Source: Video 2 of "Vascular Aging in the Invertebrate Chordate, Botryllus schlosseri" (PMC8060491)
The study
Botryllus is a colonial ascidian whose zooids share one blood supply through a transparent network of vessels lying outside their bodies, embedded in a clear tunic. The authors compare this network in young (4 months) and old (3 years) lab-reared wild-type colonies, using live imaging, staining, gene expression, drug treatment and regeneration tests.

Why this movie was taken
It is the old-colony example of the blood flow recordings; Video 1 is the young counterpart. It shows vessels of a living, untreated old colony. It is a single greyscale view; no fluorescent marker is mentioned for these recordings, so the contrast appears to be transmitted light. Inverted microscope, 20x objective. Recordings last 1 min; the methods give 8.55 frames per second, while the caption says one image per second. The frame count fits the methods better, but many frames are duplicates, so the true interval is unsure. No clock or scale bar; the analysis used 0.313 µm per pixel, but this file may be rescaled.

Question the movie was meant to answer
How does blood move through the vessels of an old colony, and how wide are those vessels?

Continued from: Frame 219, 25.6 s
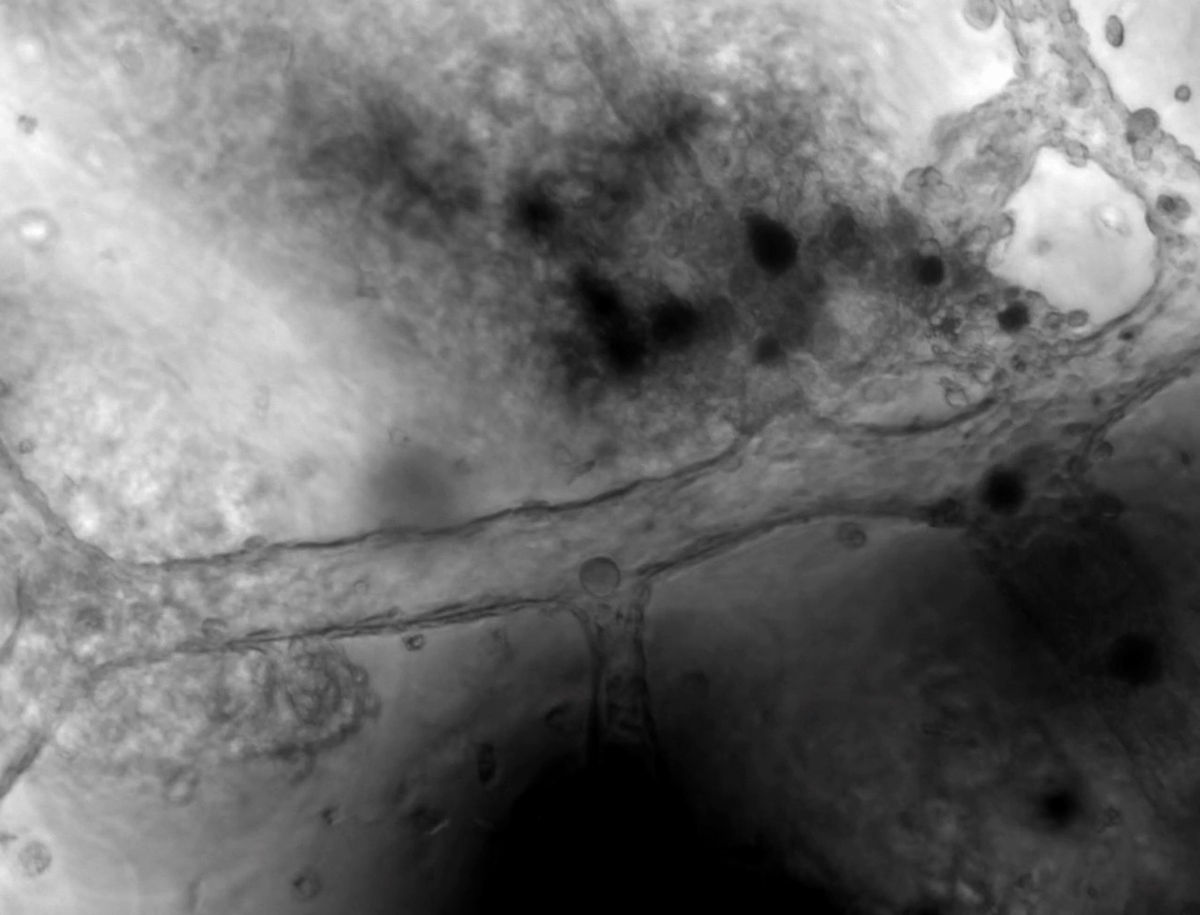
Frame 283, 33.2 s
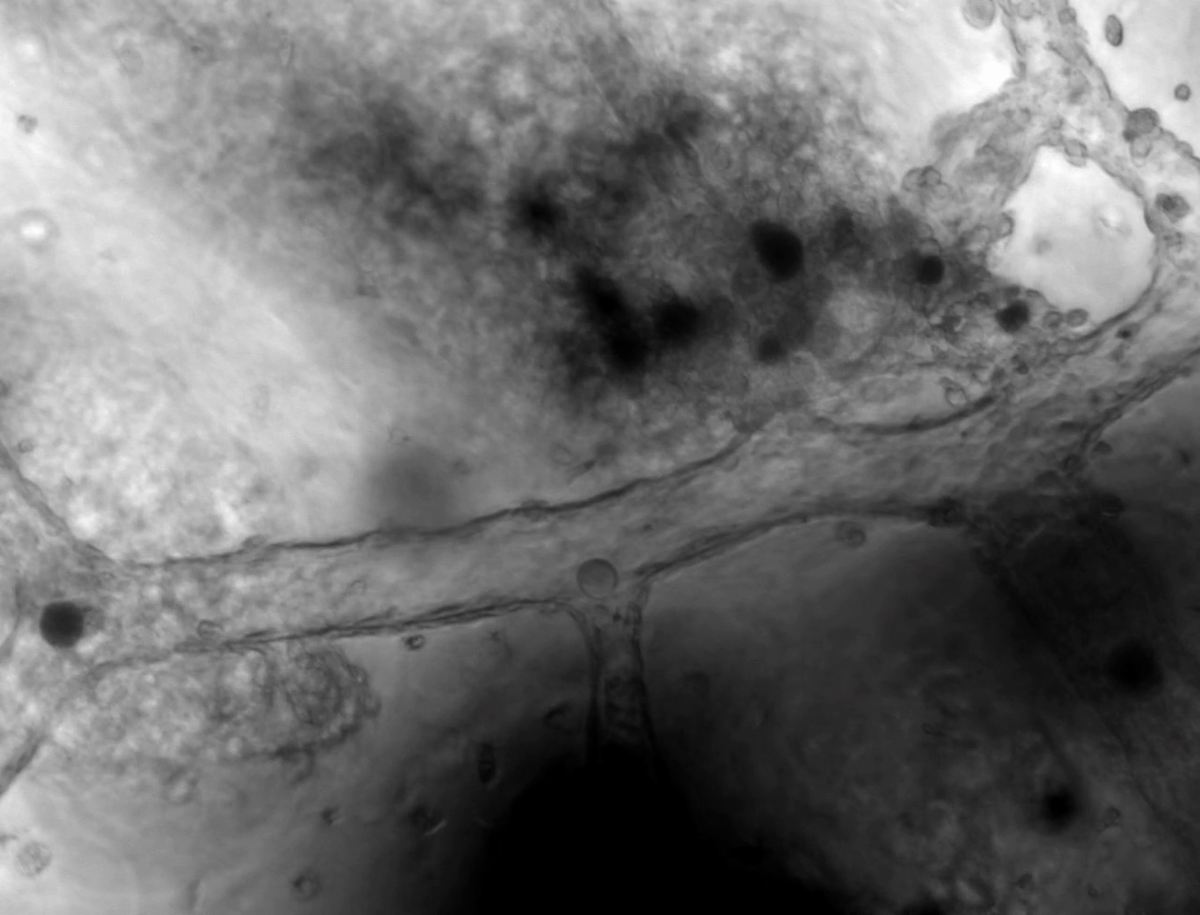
The reversal runs at full strength along the trunk: blood carries the dense cell from the island junction back to the granular junction where it first appeared. It covers about ten vessel widths in under five seconds, faster than on the outward trip, with no visible change in the narrowed bore, so the wall does not squeeze it along. A smaller hemocyte follows and crosses the trunk even faster, in about two seconds, at roughly 140 µm per second if the stated scale holds.

The backflow is uneven. The dense cell is blurred while travelling, slow and sharper near the side branch at 27.6–28.4 s, then blurred again. The hemocyte that passes the branch two seconds later shows no such dip, so a gap between pushes is more likely than a fixed obstacle at the mouth. The lodged cell stays put, so it resists flow in both directions.

The dense cell stops in the granular junction at about 30.4 s, while the following hemocyte is still streaming toward it and arrives about a second later. The dense cell is therefore caught there, perhaps against a resident cell, before the push ends. After about 31.5 s the push has faded: small hemocytes left near the island end of the trunk only creep in the same direction.

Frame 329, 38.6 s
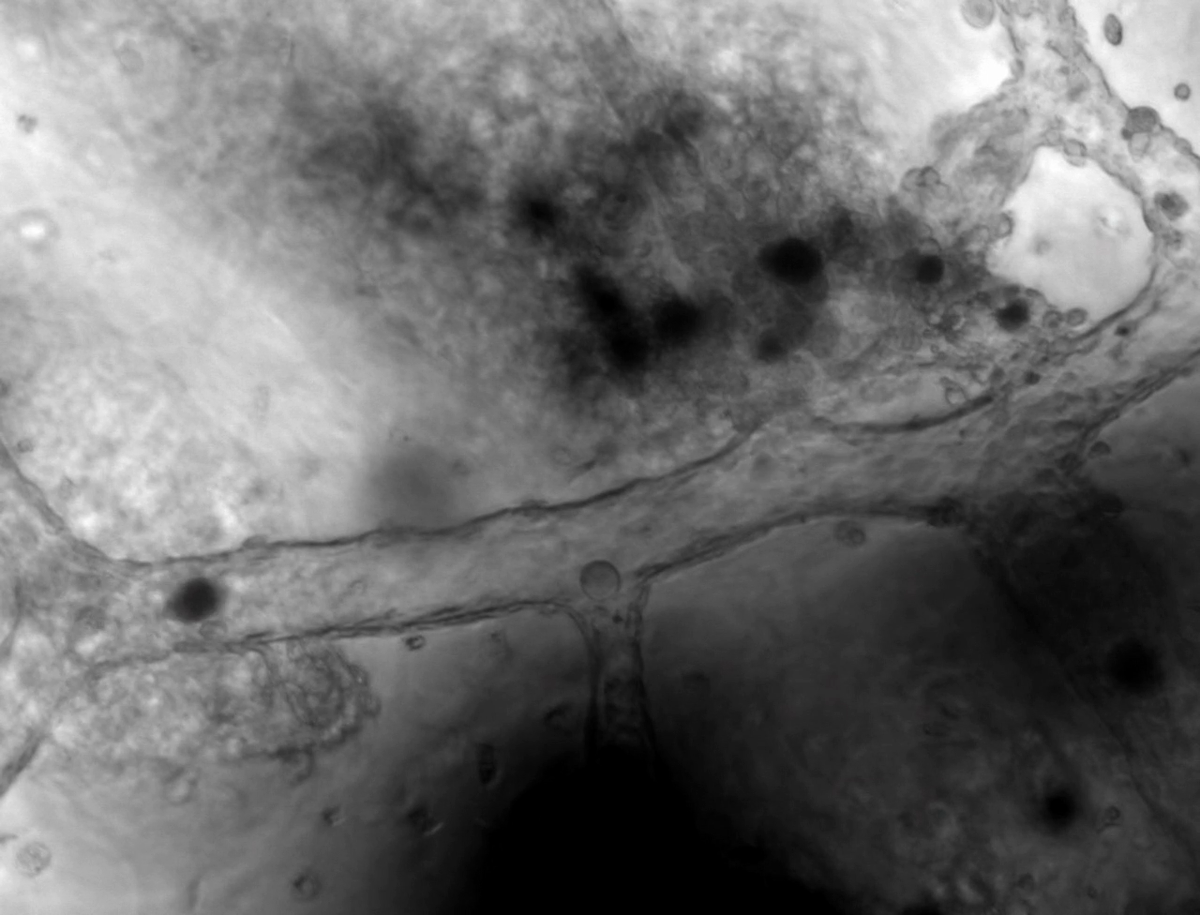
The blood changes direction a second time, after one more backward pulse. From about 34.5 s a small clump of hemocytes shoots from the island junction toward the side branch, about six vessel widths in one second, and stops just past the branch mouth at 35.7 s. The dense cell in the granular junction does not follow, so it is still held there, probably lightly against a pale round cell beside it. The clump then rocks back and forth about once per second until 37.1 s, as if opposing pressures were nearly balanced while one or more pumps kept beating.

The clump and the dense cell then set off toward the island together at about 37.2 s, although they lie several vessel widths apart. Shared pressure is therefore driving this second reversal, rather than a local release. The dense cell advances about one diameter by 37.6 s and roughly two more by 38.6 s, so it was not firmly bound. This backflow lasted about 15 seconds, short for one tunicate heart phase in other work (PMC5160921), so competing pushes from several zooids or ampullae are now more plausible.

The trunk begins to reopen, from about 8% to 5% below its starting width, as if refilling. A pigmented body in the thick tissue also shifts slightly. The branch-mouth cell stays lodged.

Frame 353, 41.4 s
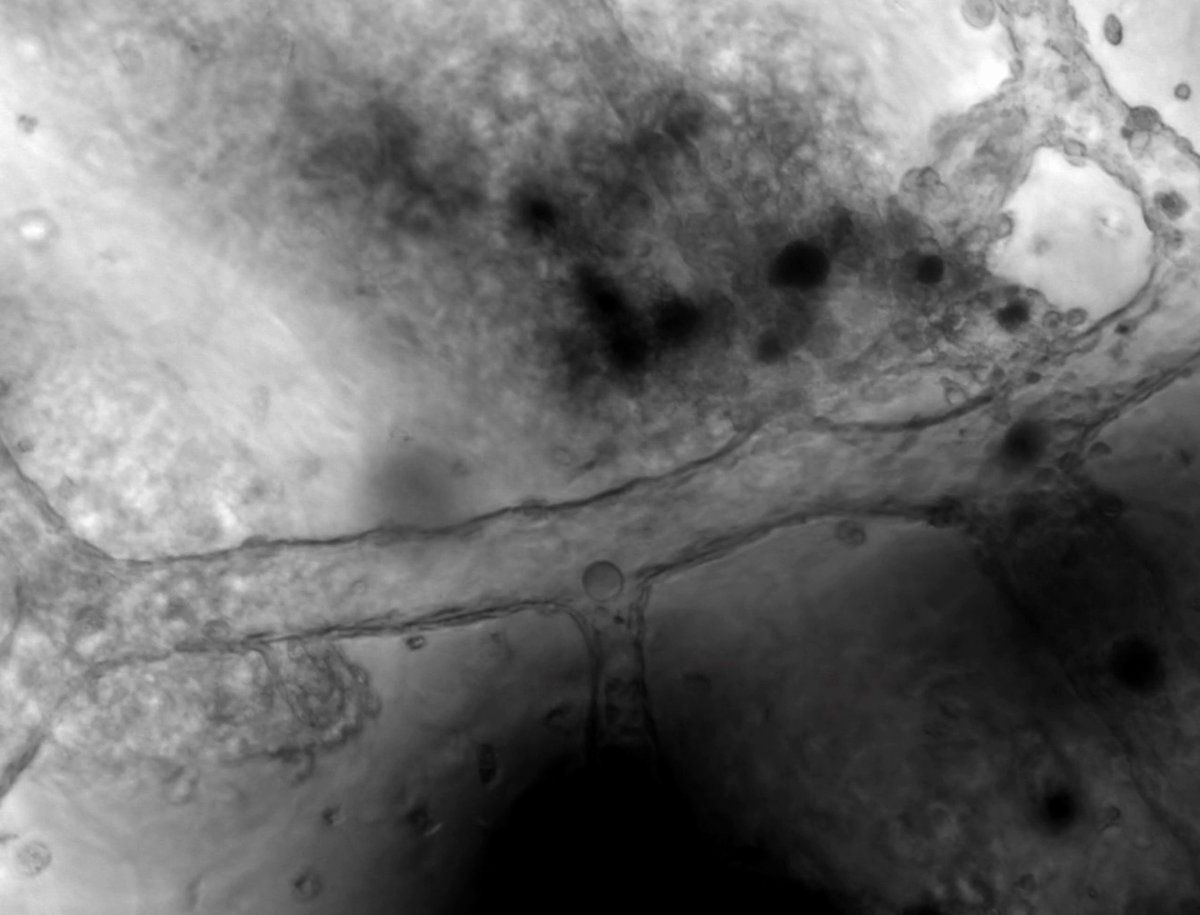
The second reversal now drives blood hard along the whole trunk. In 2.8 s the dense cell travels about nine vessel widths, from near the granular junction past the dark wall cluster into the island junction, following smaller hemocytes that left the branch region before it. This is its own fastest crossing so far, about two and a half times the average pace of its first outward trip, though smaller hemocytes moved faster still during the backflow. It speeds up to about 40.9 s, then slows slightly as the trunk widens, as expected when the same flow fills a larger cross-section, though a weakening push would look similar.

The cell passes the side branch without slowing, so its earlier dips there more likely reflected gaps between pushes or inflow from the branch than fixed drag from the wall or lodged cell. This longer, smoother push may come from heart beats and ampullar pressures reinforcing each other, but neither pump is visible.

The trunk keeps reopening and is now only about 3% below its starting width. Flow and bore rise together, as if blood pressure were refilling a compliant tube. The branch-mouth cell stays lodged despite the stronger current.

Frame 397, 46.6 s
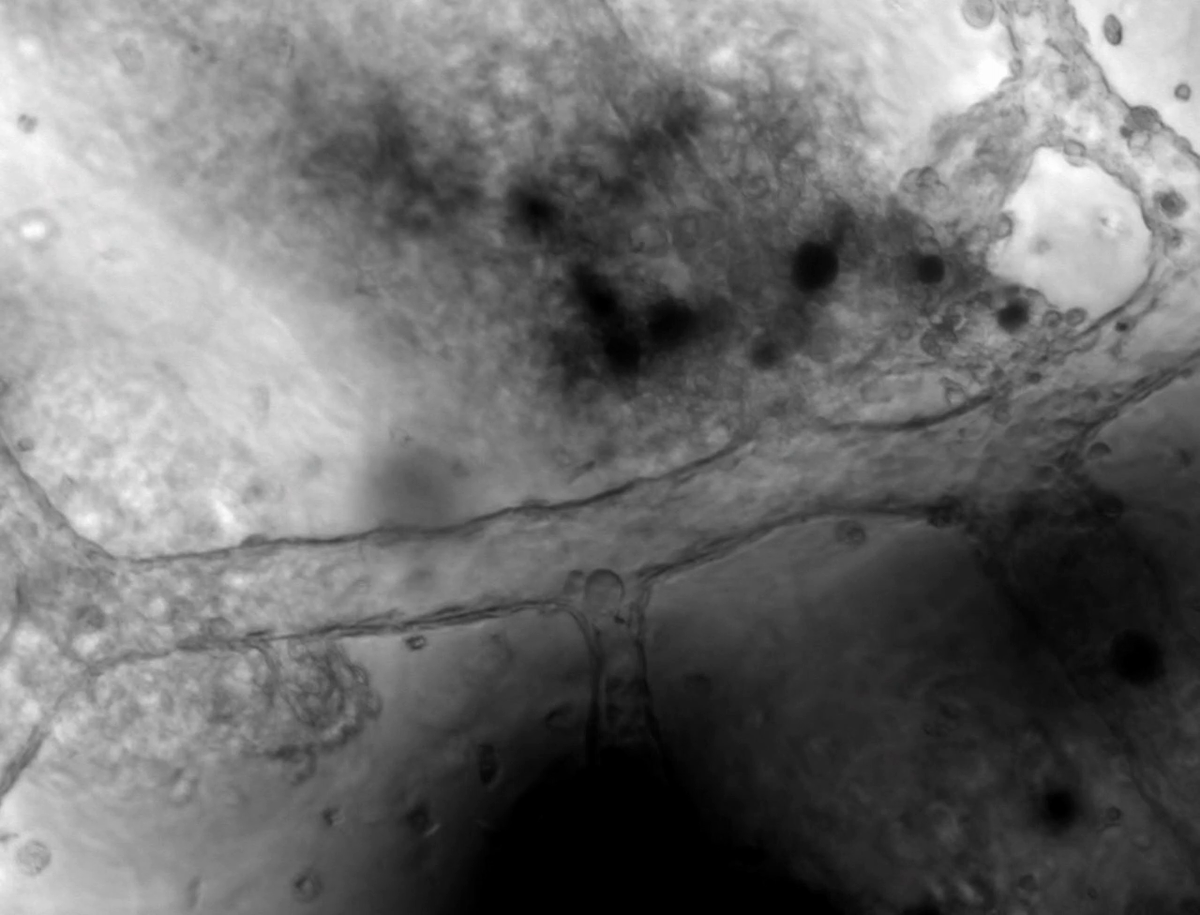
The second reversal carries the dense cell right through the island junction and out of view. By 42.2 s it has entered the channel beside the island, about one and a half trunk widths on, and by 43.2 s it is gone. It passes the region where it stalled on its first trip, so that standstill more likely reflected balanced pressures than a blocked entrance.

Blood keeps flowing toward the island behind it, as faint small hemocytes stream along the trunk. Between about 43 and 44 s, those on the granular side of the branch move about twice as fast as those already past it, although the trunk is no wider there. Part of the blood is therefore probably turning into the side branch, the opposite of the outflow seen earlier. Two changes at the mouth fit this: the lodged cell sinks into the branch and lengthens by 46.6 s, and a small hemocyte, carried along the trunk from the granular junction, stops against the granular-side lip at about 46.2 s. A second, rounder hemocyte follows, still short of the branch.

The trunk reaches its widest since the opening seconds at about 43 s, some 3% below its starting width, then begins to narrow. The pigmented body in the thick tissue shifts slightly toward the island, from an unknown cause.

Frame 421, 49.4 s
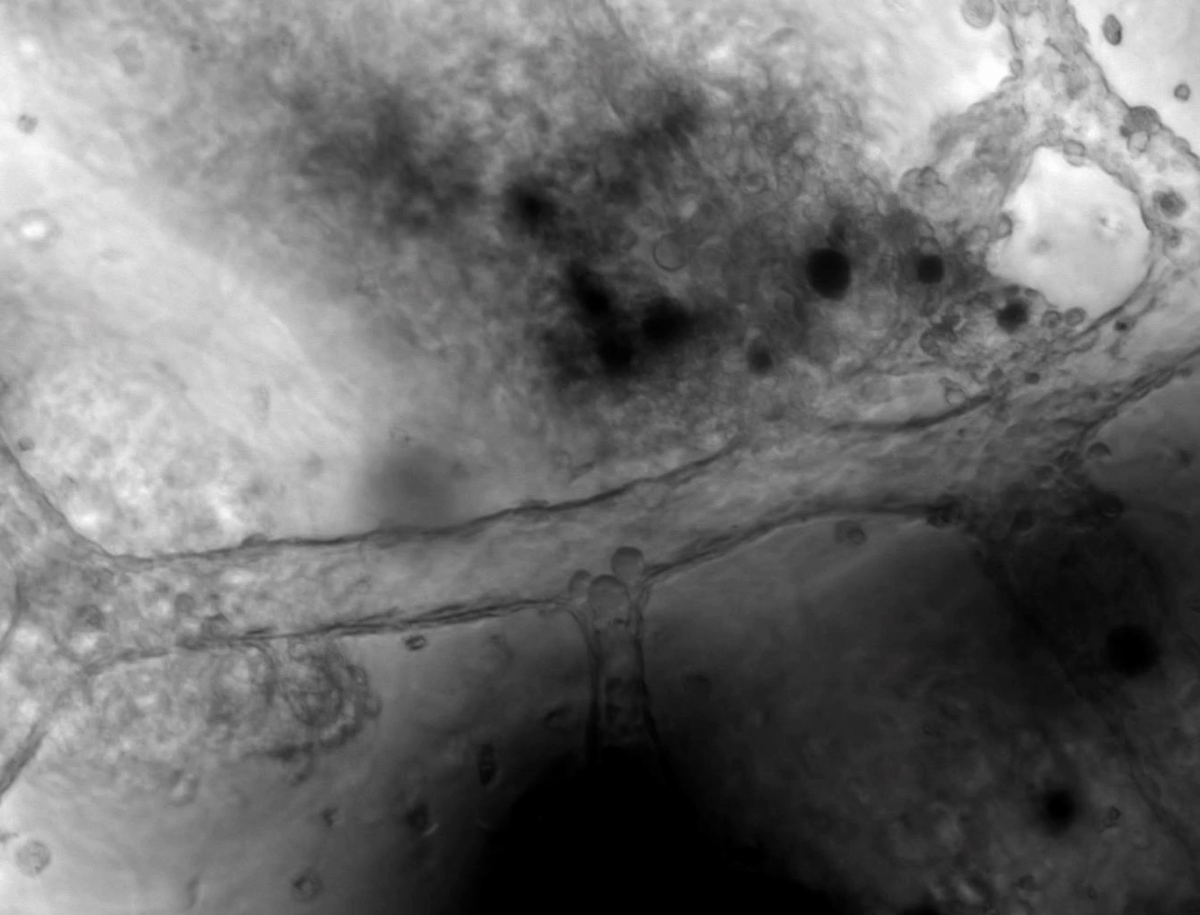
The branch mouth is now gathering cells rather than holding just one, so it acts as a trap at the trunk's edge. A second round hemocyte rides the trunk's blood from the granular junction, crosses over the lodged cell at about 47.2 s and stops at the island-side lip by 47.5 s, then hardly moves through 49.4 s. The lodged cell and the small hemocyte on the opposite lip remain beside it. Two cells in a row have left the same current at the same opening, so flow turning into the branch probably draws them there, and contact with the lodged cell or adhesion to the lip then holds them.

The push toward the island is ending: a small hemocyte beyond the branch still moves that way until about 48 s, after which no tracer in the trunk moves clearly. The newcomer may therefore be sticking or simply resting in still blood.

In the thick tissue, the pigmented body keeps shifting toward the island while neighbouring dark masses move slightly the other way. The tissue is therefore probably deforming, perhaps by contraction or shifting blood volume, rather than drifting as a whole. The trunk narrows again as well, to about 6% below its starting width, so vessel and tissue may share one slow contraction.

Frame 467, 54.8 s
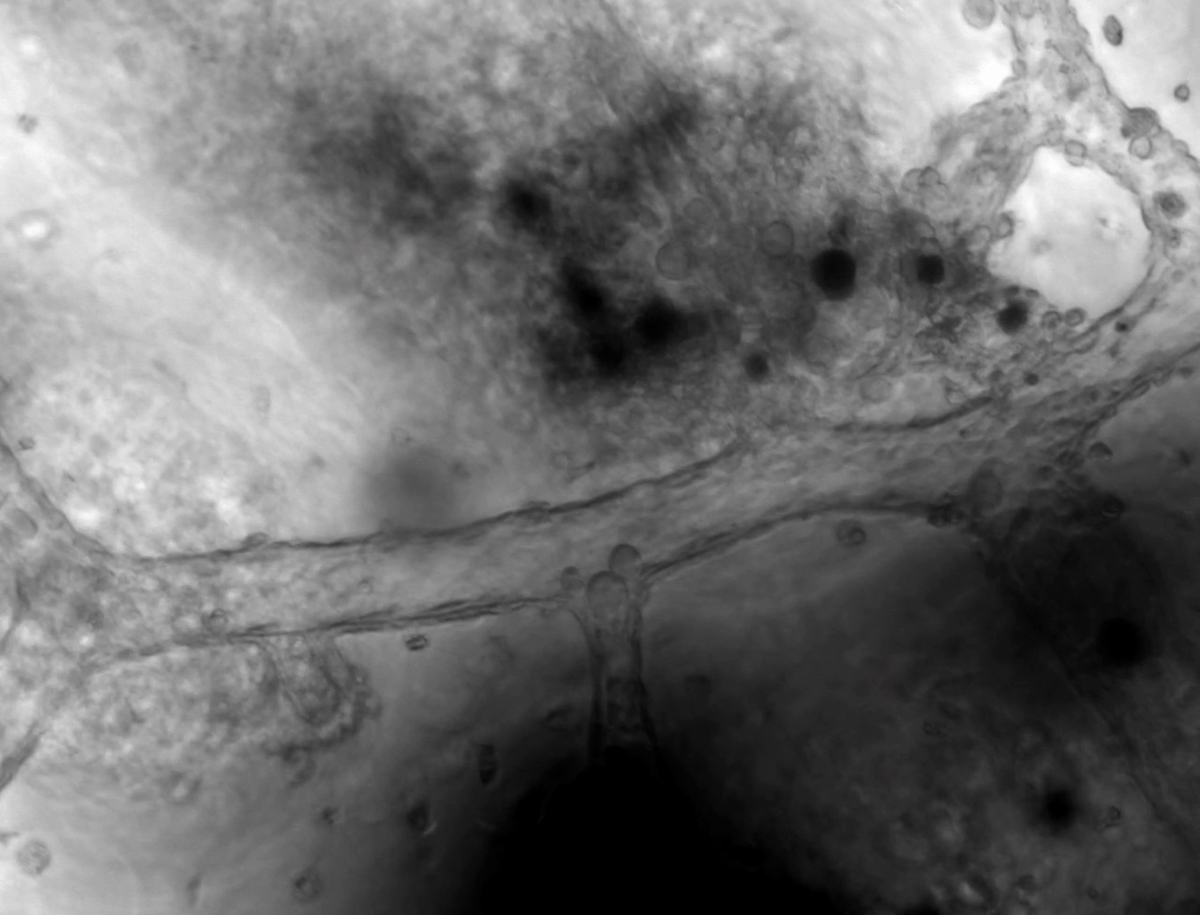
The trunk is now closing steadily while its blood stands almost still: both walls move inward and the bore falls from about 6% to 12% below its starting width. The long lull since the last push suggests that the vessel is losing filling pressure or contracting slowly. From other work, vessel epithelium is electrically excitable, and ampullae contract in synchrony and make the whole colony pulsate (PMC9720745), so either is possible.

A large, smooth hemocyte has appeared at the dark wall cluster in the island junction by about 52 s and creeps toward the trunk. Near it, a small hemocyte still moving toward the island turns back at about 54.1 s, the first sign that the flow may be reversing again.

At the branch mouth, the lodged cell and the newer hemocyte both hold, which favours adhesion or wedging. The small hemocyte on the opposite lip shifts slightly toward the granular junction along the wall, so it is less firmly fixed.

The thick tissue beside the trunk appears to carry blood as well. Pale round hemocytes come and go there: one appears beside a resident round cell at 50.4 s and fades soon after, and another is visible nearer the large pigmented body by 53.9 s, although some may only be entering focus. The pigmented body and the dark masses keep edging apart.

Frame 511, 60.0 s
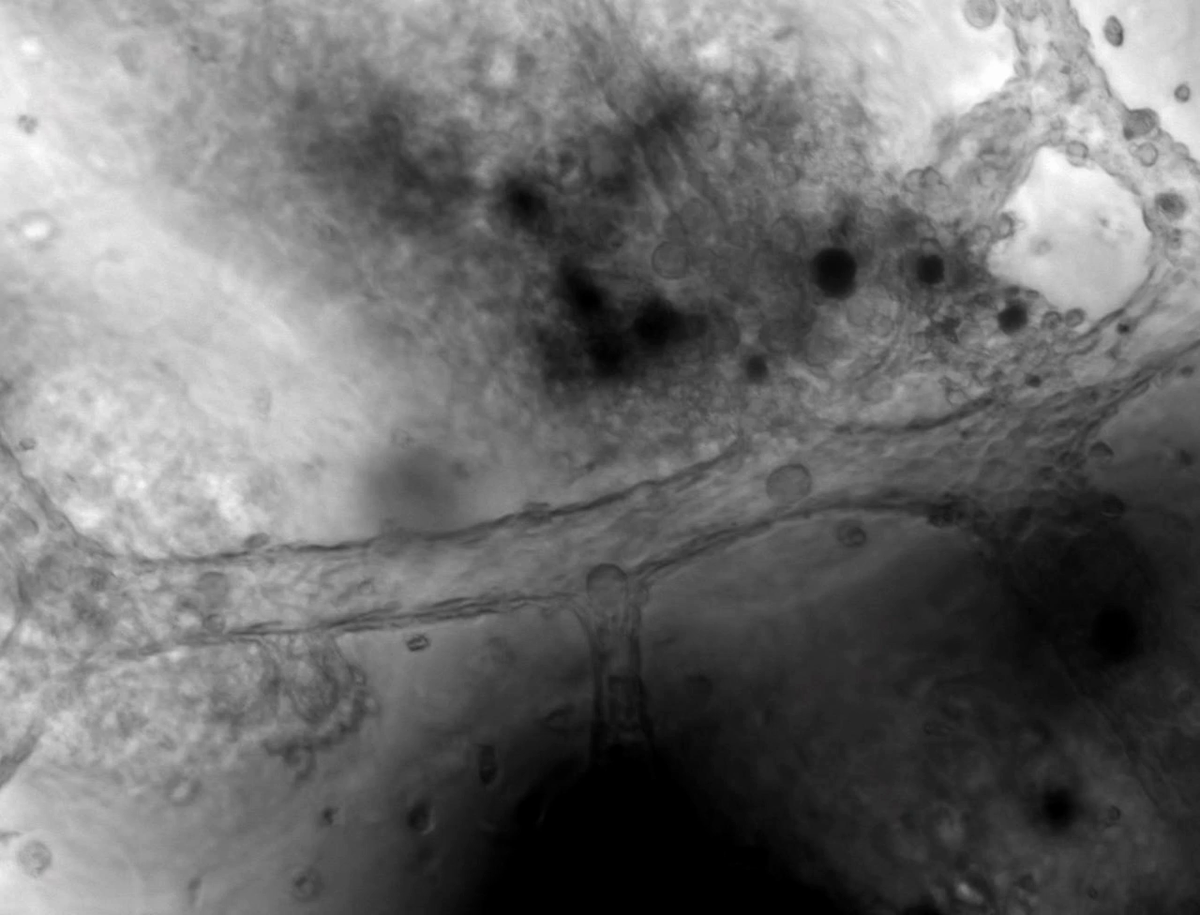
The blood reverses a third time, again flowing from the island junction toward the granular junction. The large smooth hemocyte leaves the dark wall cluster and travels about two trunk widths, fastest between 56.6 and 57.4 s. It then barely creeps from 58.2 s, but the push has not faded: hemocytes near the branch and beyond it accelerate toward the granular junction over the same two seconds. The large cell is therefore probably slowed near the wall, although blood joining from the branch could also leave its stretch slower.

The same push strips cells from the branch mouth. The small hemocyte shifts along the wall by 56.6 s, then the newer one crosses over the lodged cell between 56.6 and 58.2 s, and both are gone by 60.0 s. Their capture was therefore brief, not the lasting trapping I proposed; a round cell near the granular junction may be one of them. Only the original cell holds, probably wedged or firmly adhered.

Both trunk walls keep moving inward, to about 16% below the starting width, the narrowest of the minute. Such slow closing is too weak to drive the fast reversals, which probably come from hearts and ampullae elsewhere, but it shows that the vessel is a changing, compliant tube rather than a rigid pipe.

